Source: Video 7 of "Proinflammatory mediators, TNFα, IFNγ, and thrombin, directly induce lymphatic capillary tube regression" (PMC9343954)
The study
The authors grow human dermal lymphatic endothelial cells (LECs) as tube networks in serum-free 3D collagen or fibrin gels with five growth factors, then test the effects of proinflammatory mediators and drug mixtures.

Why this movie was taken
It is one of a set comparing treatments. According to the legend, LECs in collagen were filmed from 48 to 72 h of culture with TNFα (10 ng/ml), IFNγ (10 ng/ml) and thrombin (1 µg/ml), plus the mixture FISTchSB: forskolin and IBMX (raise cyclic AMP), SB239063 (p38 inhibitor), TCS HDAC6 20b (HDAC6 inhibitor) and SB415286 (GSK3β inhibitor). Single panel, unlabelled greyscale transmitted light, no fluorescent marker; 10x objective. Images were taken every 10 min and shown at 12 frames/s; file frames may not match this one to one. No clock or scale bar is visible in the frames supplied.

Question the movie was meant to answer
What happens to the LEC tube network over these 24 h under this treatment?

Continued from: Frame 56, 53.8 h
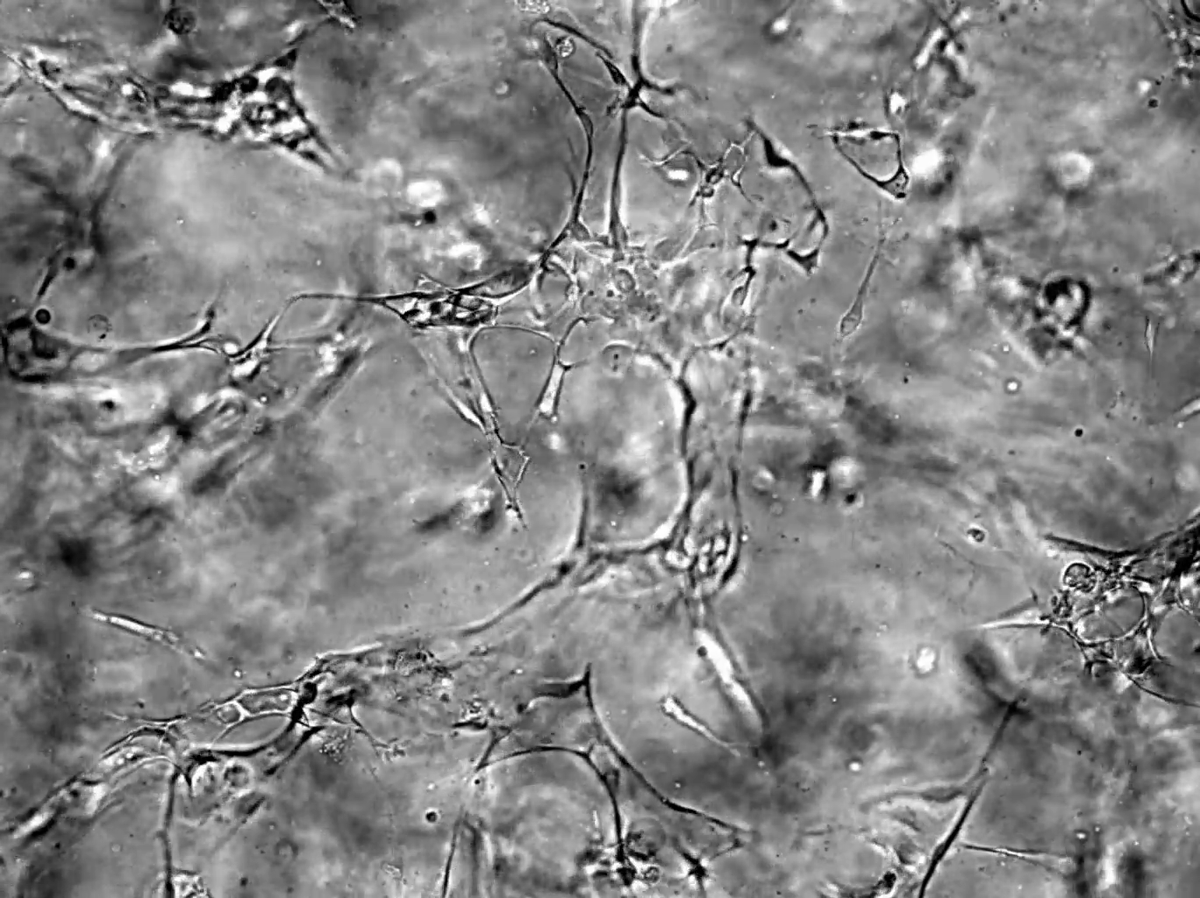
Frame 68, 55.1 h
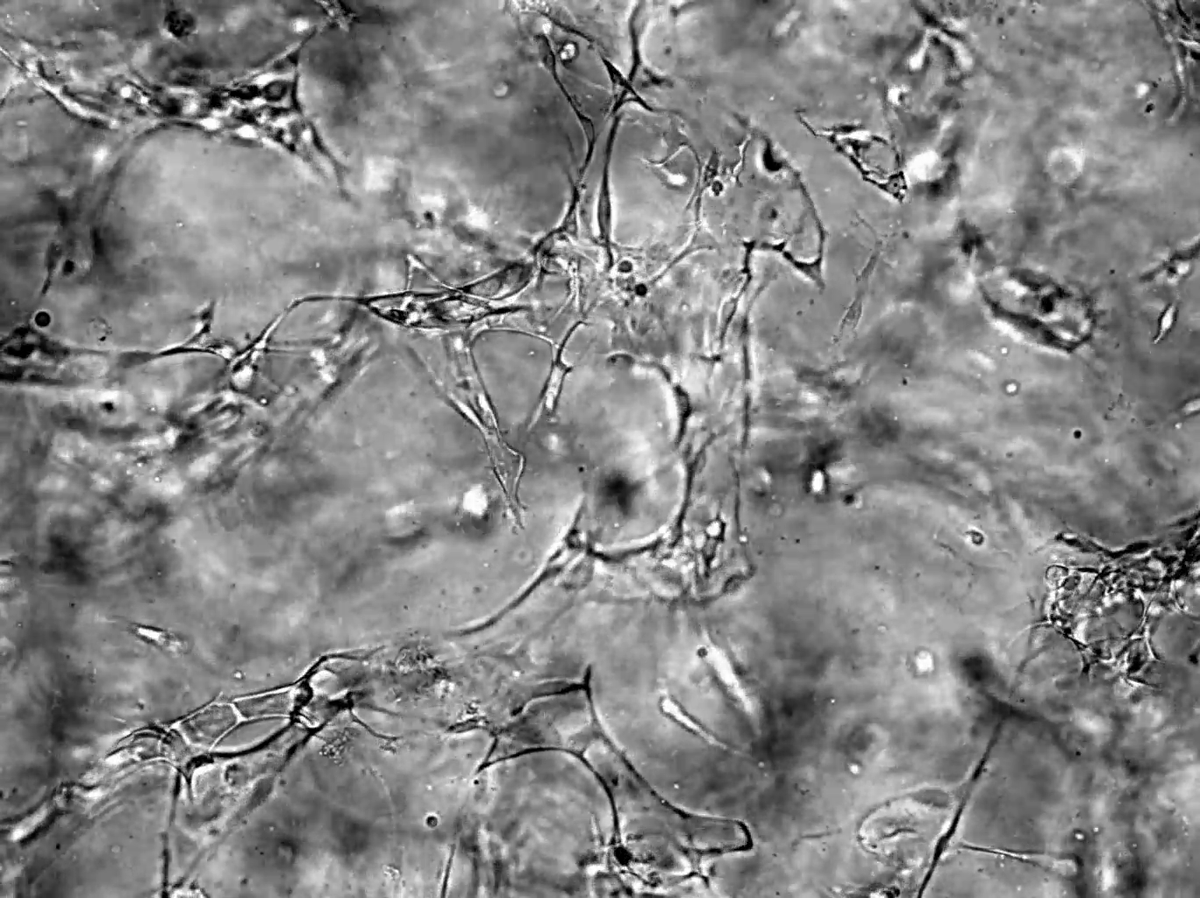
Several cells that had pulled in now spread again, so much of the earlier rounding was reversible contraction rather than death, although the network itself has not recovered. The rounded mass to the right flattens from about 54.2 h and becomes a long, tapered body, and the lower central strand's tip widens into a blunt foot. The lower-right cell keeps the broad sheet it had spread, shifting its edges without collapsing. These cells are probably renewing matrix adhesions and pushing out actin-driven protrusions. On the upper-left cord, the central cell lengthens along its strand and a pointed arm appears above it late on.

Retraction continues elsewhere. The small isolated cell loses its recent gain in length, the right-hand web withdraws its pointed arm, and the ring-shaped cell narrows. The loop's repair proves weak: the arm toward the neighbouring strand is lost, and links below the loop fade, partly perhaps through focus. Two dark round bodies in the upper sheet may be blebs or dying cells. Motility thus outlasts stable junctions; whether the mixture helps remains untestable here.

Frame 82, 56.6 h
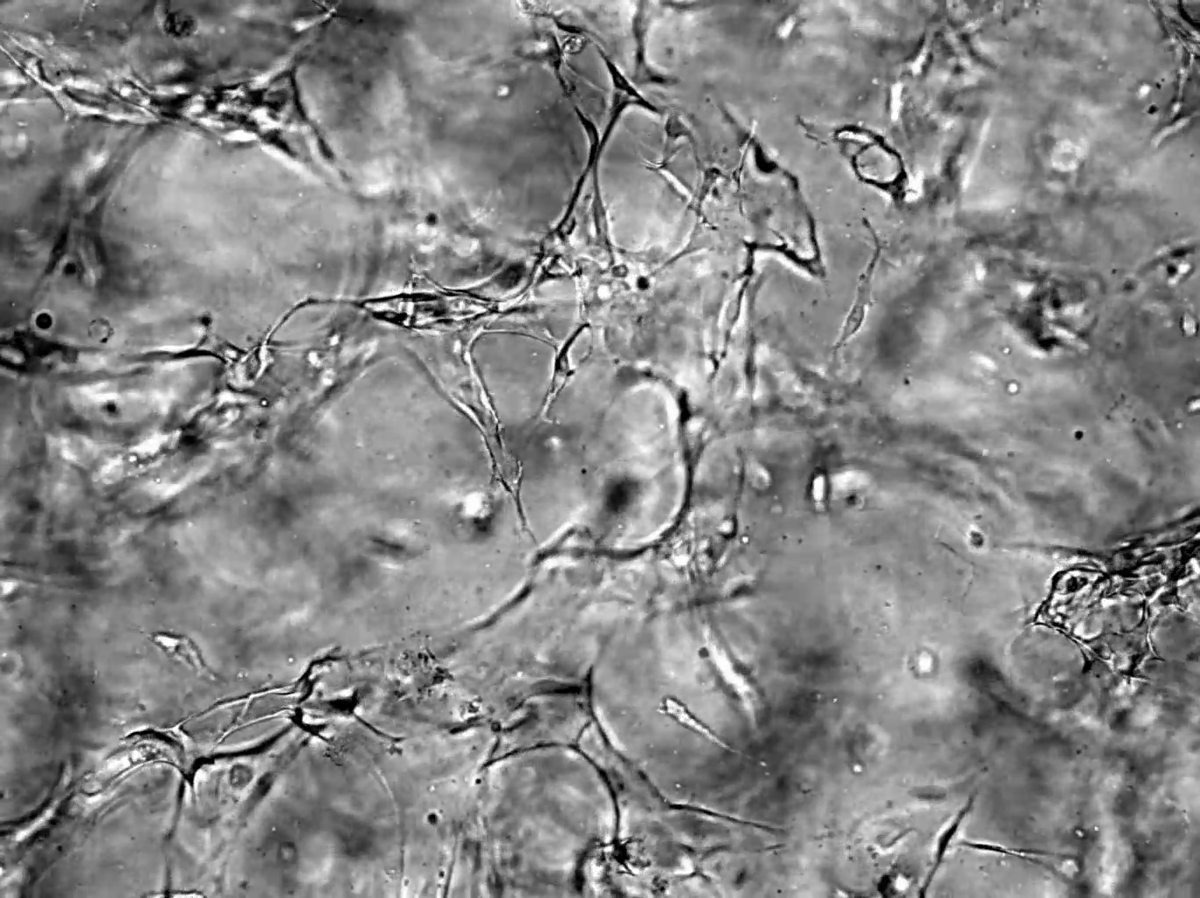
The cells now give back much of the spreading they had just regained, so recovery was brief and contraction dominates again. The long tapered cell on the right draws in steadily from about 55.3 h and ends as a compact clump. The blunt foot of the lower central strand collapses to a thin thread. The lower-right cell shortens its strand, and its sheet fades late but keeps a faint outline, so it may be leaving focus rather than retracting. These repeated cycles suggest that protrusions form but their adhesions do not mature under continuing actomyosin pull.

The long strand beside the loop thins and then appears interrupted near 56.4–56.6 h, and the lower-left partitions break down, leaving thick, knotted edges. The ring-shaped cell rounds around a clear opening, which is not proof of a lumen.

Contacts still form: two upper strands draw together, and the central sprout reaches the loop's base, which has shifted toward it. Overlap in depth could mimic both, and whether these junctions hold is the next test.

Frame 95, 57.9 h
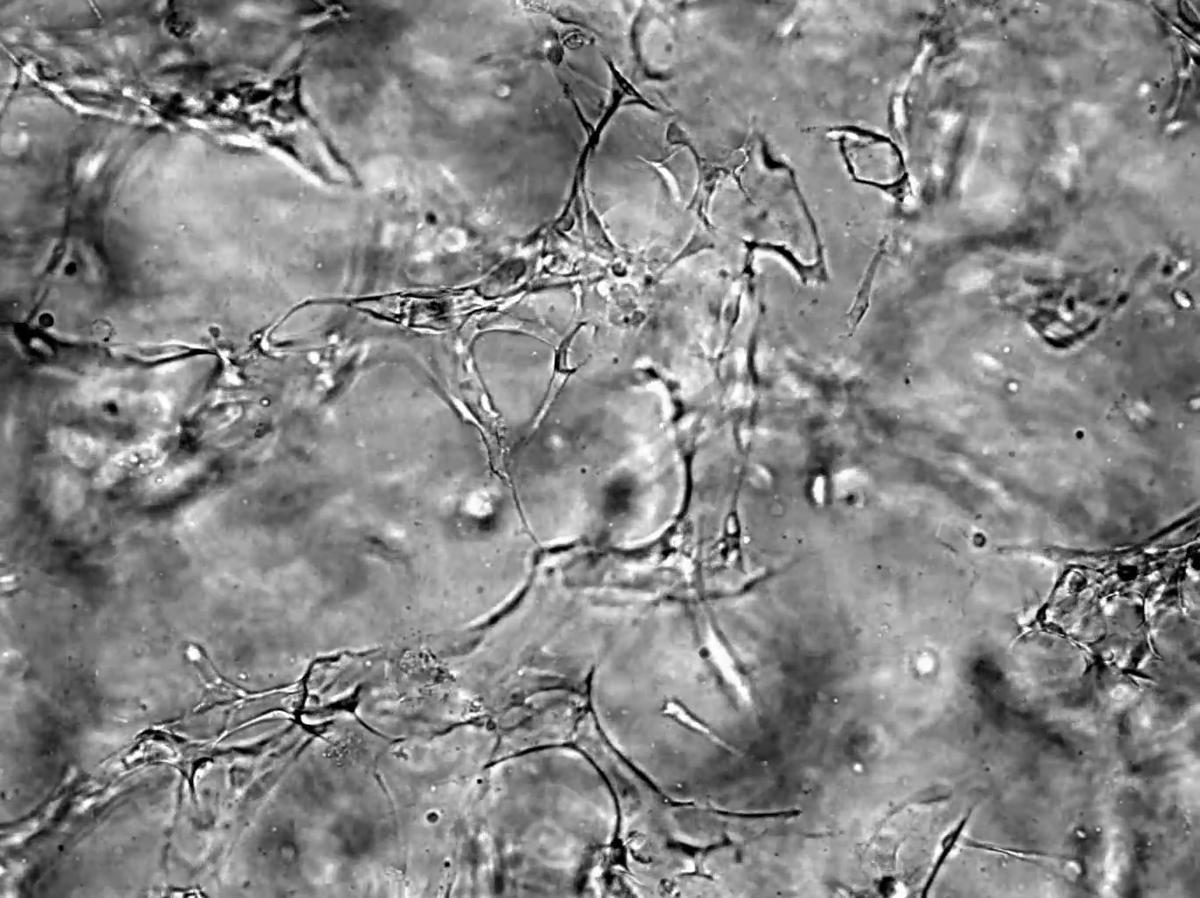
Cells re-link at several places over this interval, while the left cord begins to pull apart. The small isolated cell near the lower-left cord sends a process to it, touching by about 56.8–57.0 h, and keeps the link while its far end gathers into a rounded knob. That probably means a new cell-cell adhesion holds while the rear contracts, drawing the cell toward the network.

The central sprout keeps its contact with the loop's base, and the blunt neighbouring strand lengthens from about 57.0 h until it meets the sprout again, closing a gap. The two upper strands also stay joined along a longer stretch. The strand beside the loop looks continuous again, so its earlier interruption may have been partly focus.

Contraction has not stopped. The clumped cell that bridged the left cord splits from about 57.4 h into two knots that draw apart until only thin threads join them, as if tension were parting a contact. The loop's upper arm shortens late into a hooked end, and the spindle cell draws in its tail. Adhesion and protrusion machinery clearly still work, but this is local repair, not restoration of the network.

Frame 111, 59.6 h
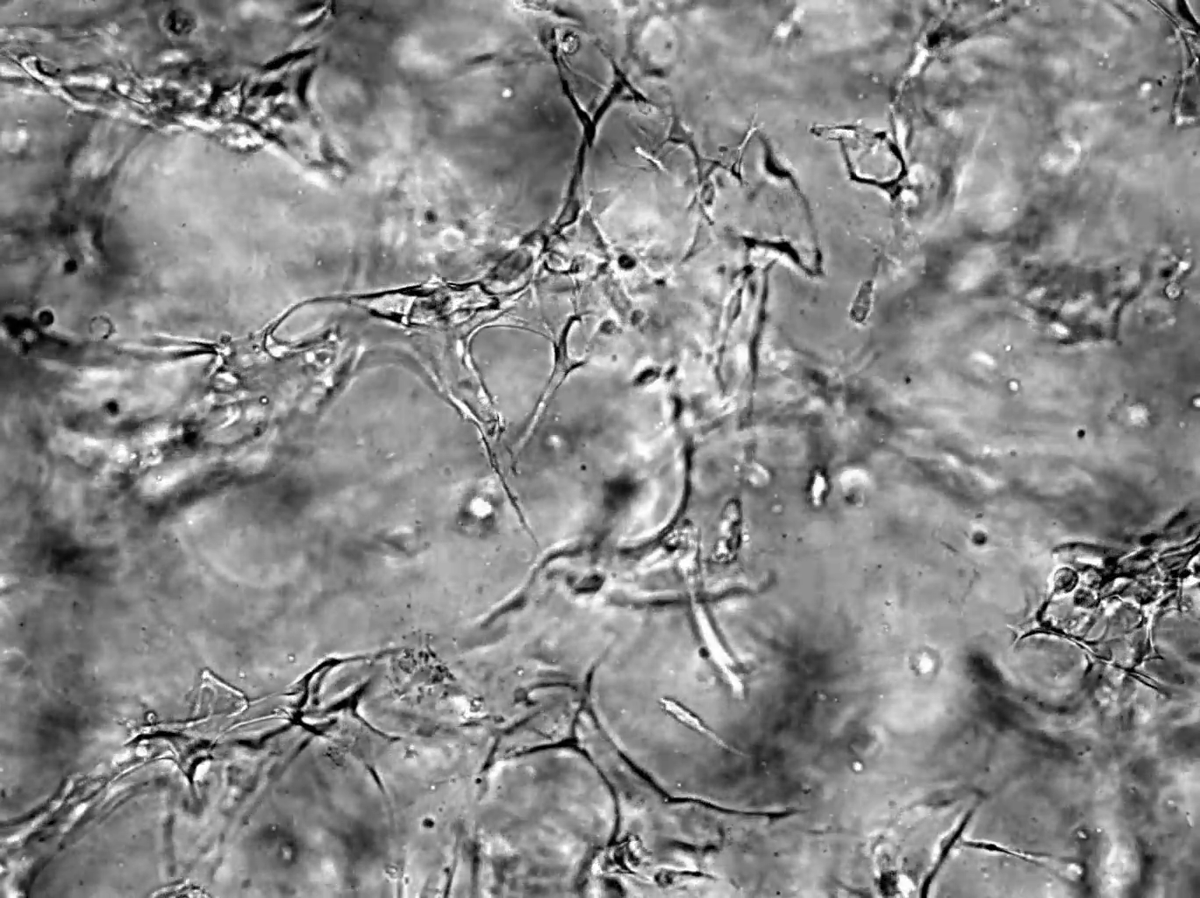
The cells keep the newest link at the network's edge but lose longer, thinner ones, so repair is local while contraction goes on. The small cell that joined the lower-left cord does not simply keep contracting: from about 58.5 h its knobbed rear opens into a triangular sheet resting broadly on the cord. Cell-cell adhesion probably stabilised first, letting actin-driven spreading resume. In the upper network, one arm of the joined strands thickens.

Beside the loop, the long strand's lower thread fades from about 59 h, leaving an oval body alone, though focus may contribute. The spindle cell lengthens until about 59.3 h, then shortens abruptly, consistent with tail release under tension. The sprout's hold on the loop's base now looks doubtful.

The loop's hooked end condenses into dark, rounded bodies from about 58.8 h, and similar bodies gather along the upper sheet. This suggests fragmentation or blebbing, and some cells may be dying, but unlabelled images cannot confirm it.

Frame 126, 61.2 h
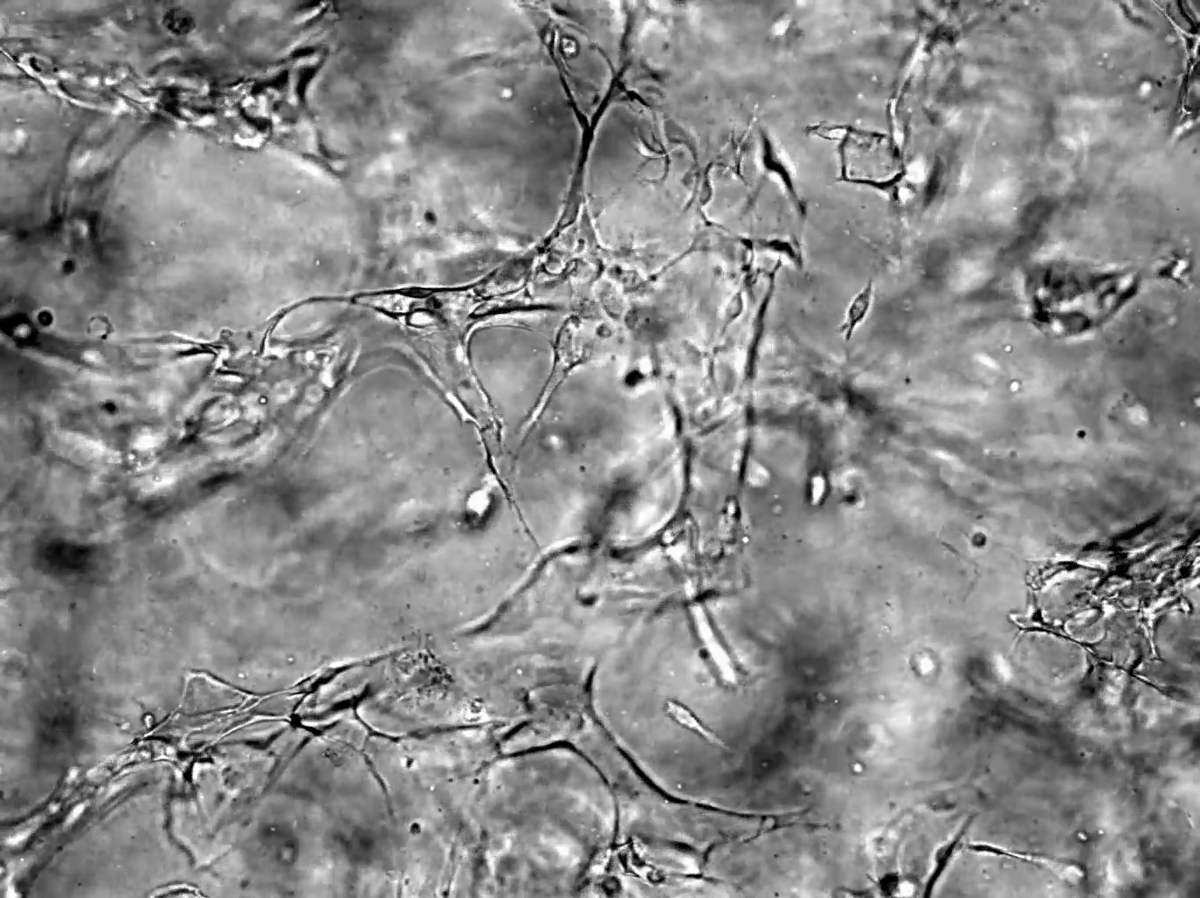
The cells are reinforcing some routes while abandoning others, so the network is being rewired rather than rebuilt. The long strand beside the loop thickens and reaches its oval body again from about 60.5 h; its thread was probably thin or out of focus at 59.6 h, not lost. The small cell that joined the lower-left cord stretches along it, and a neighbour's process lengthens until it appears to bridge to the lower central cells. Renewed actin-driven protrusion along existing contacts would explain both, although overlap in depth could mimic the bridge.

At the lower central branch point, two strands come apart late, and the upper arched strand thins as its cell becomes a spindle. The cord crossing below the loop also fades, perhaps partly through focus. These losses suggest contacts giving way under tension. The mass at the far right condenses, while the isolated spindle cell sends a process from its formerly blunt end, showing that it can still repolarise.

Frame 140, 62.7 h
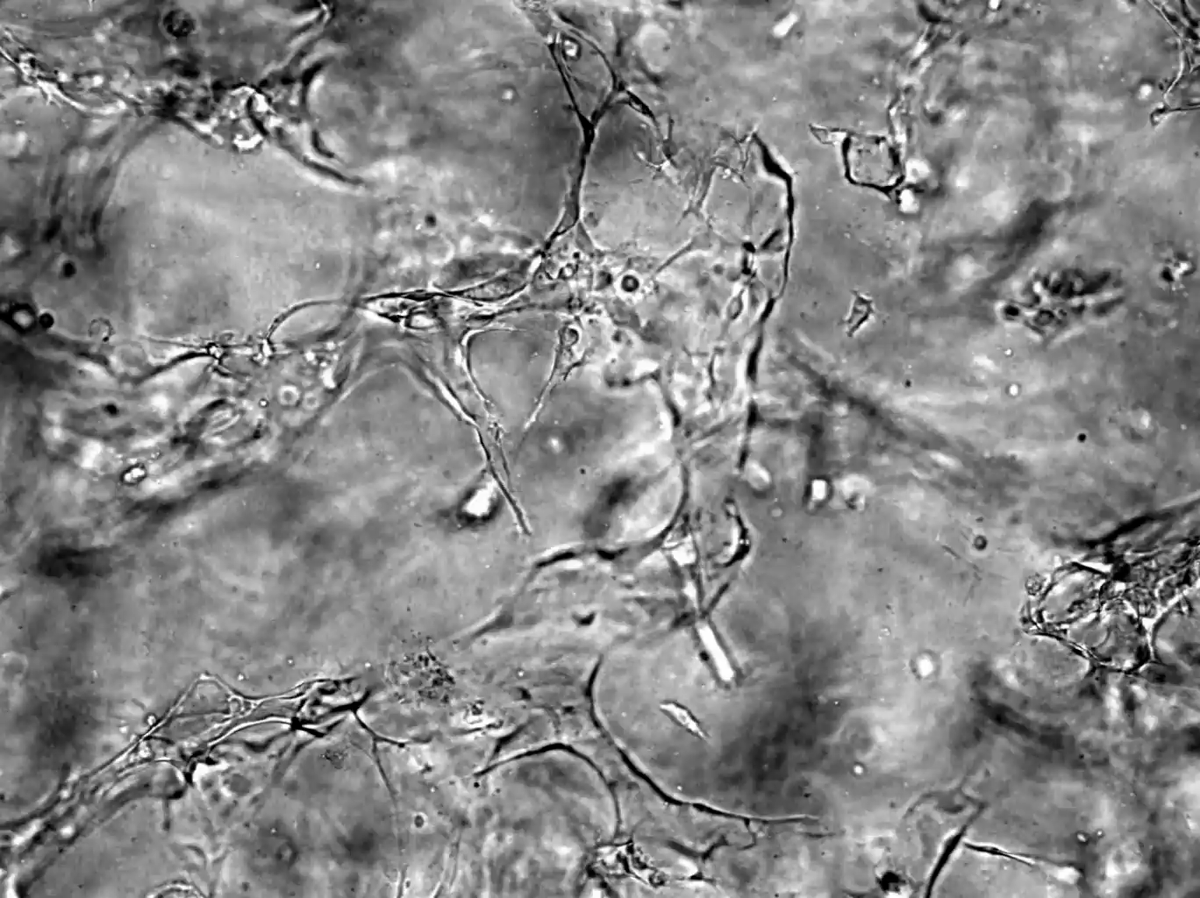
The cells build one continuous route while surrendering several side links, so the rewiring carries on. The upper cell that had become a spindle lengthens downward, reaches the short crossing cell by about 61.7 h, and by 62.5 h forms an unbroken curved strand with the long cord beside the loop. That probably means protrusion along a neighbour followed by new cell-cell adhesion. The same cord loses its hold below: its thin lower end parts again from the oval cell, which bends into a crescent and puts a foot toward the branch beneath.

The left cord also repairs itself: the gap between the two knots that had drawn apart is spanned by straight strands at about 62.1–62.5 h.

The bridge from the lower-left cells to the lower centre did not last, and the central sprout's thread late on ends as a blunt tip just short of the loop's base. The right-hand web draws in its pointed arms, and the isolated spindle cell loses its new process and becomes compact, so its repolarisation was brief. The far-right mass turns granular with a round body at its edge, suggesting blebbing or death, though unproven.

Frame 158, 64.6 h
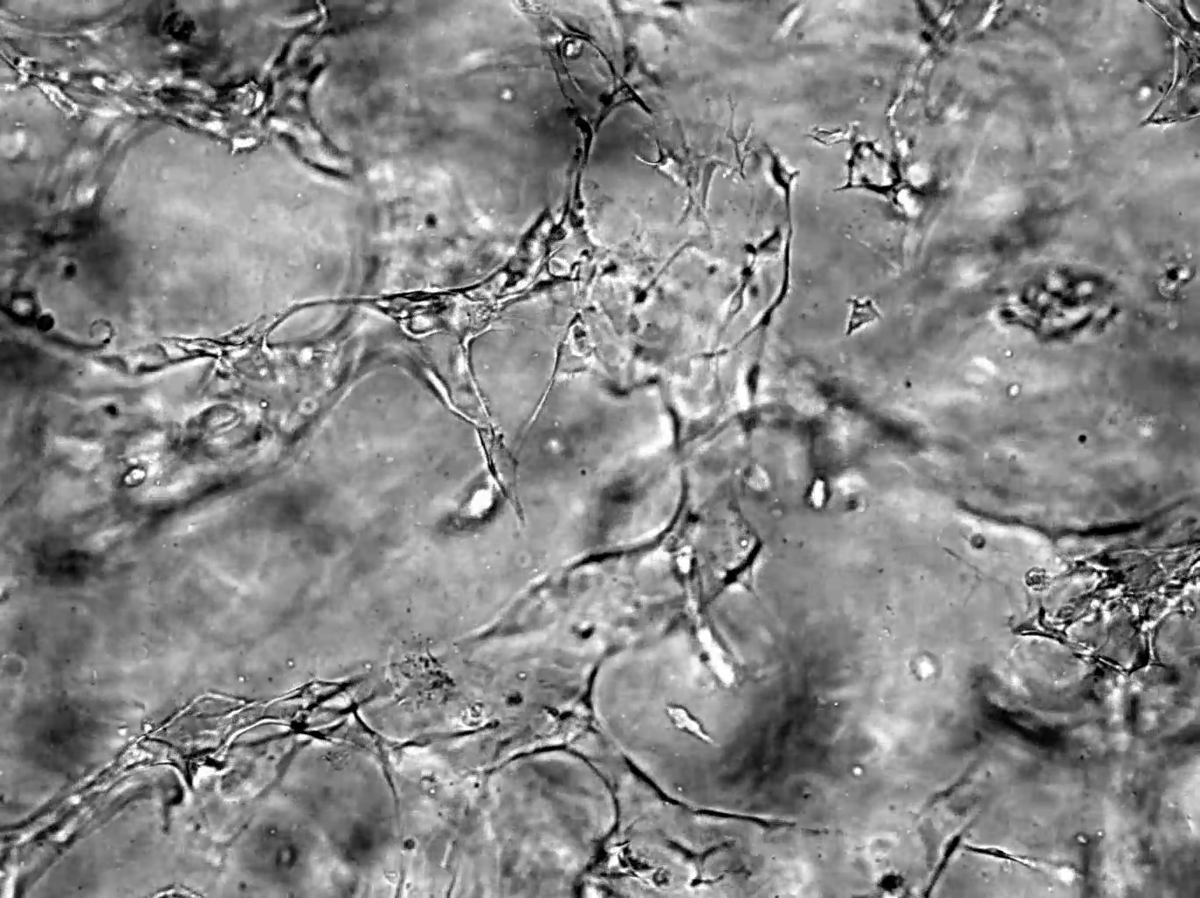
The cells break the continuous route they had just built and reconnect the network elsewhere. From about 64.0 h the long cord beside the loop bends away from the cell below it and by about 64.3–64.6 h points to the lower left, leaving that cell short and isolated. The new contact was probably too immature to hold under tension, so my "unbroken" strand was short-lived.

The loop's upper arm, a short hook until now, extends across the open apex and appears to meet the foot of the neighbouring strand by about 63.8–64.2 h. The crescent cell opens into an angular sheet with a thick foot, which suggests adhesion followed by actin-driven spreading. At the lower central branch point the strands rejoin in a dark node, and a curved strand again appears to link it to the lower-left cells. Above the right-hand web a long strand reaches toward the centre from about 63.6 h, though it may partly be entering focus.

Contraction and damage persist: the branched strand at the upper left of the sheet, smooth at 63.2 h, becomes beaded along its stalk from about 63.8 h, consistent with blebbing or fragmentation. The web narrows and the central sprout's tip thins late. The ring-shaped cell crumples at the end and its clear opening shrinks; that alone does not show whether it encloses a lumen.

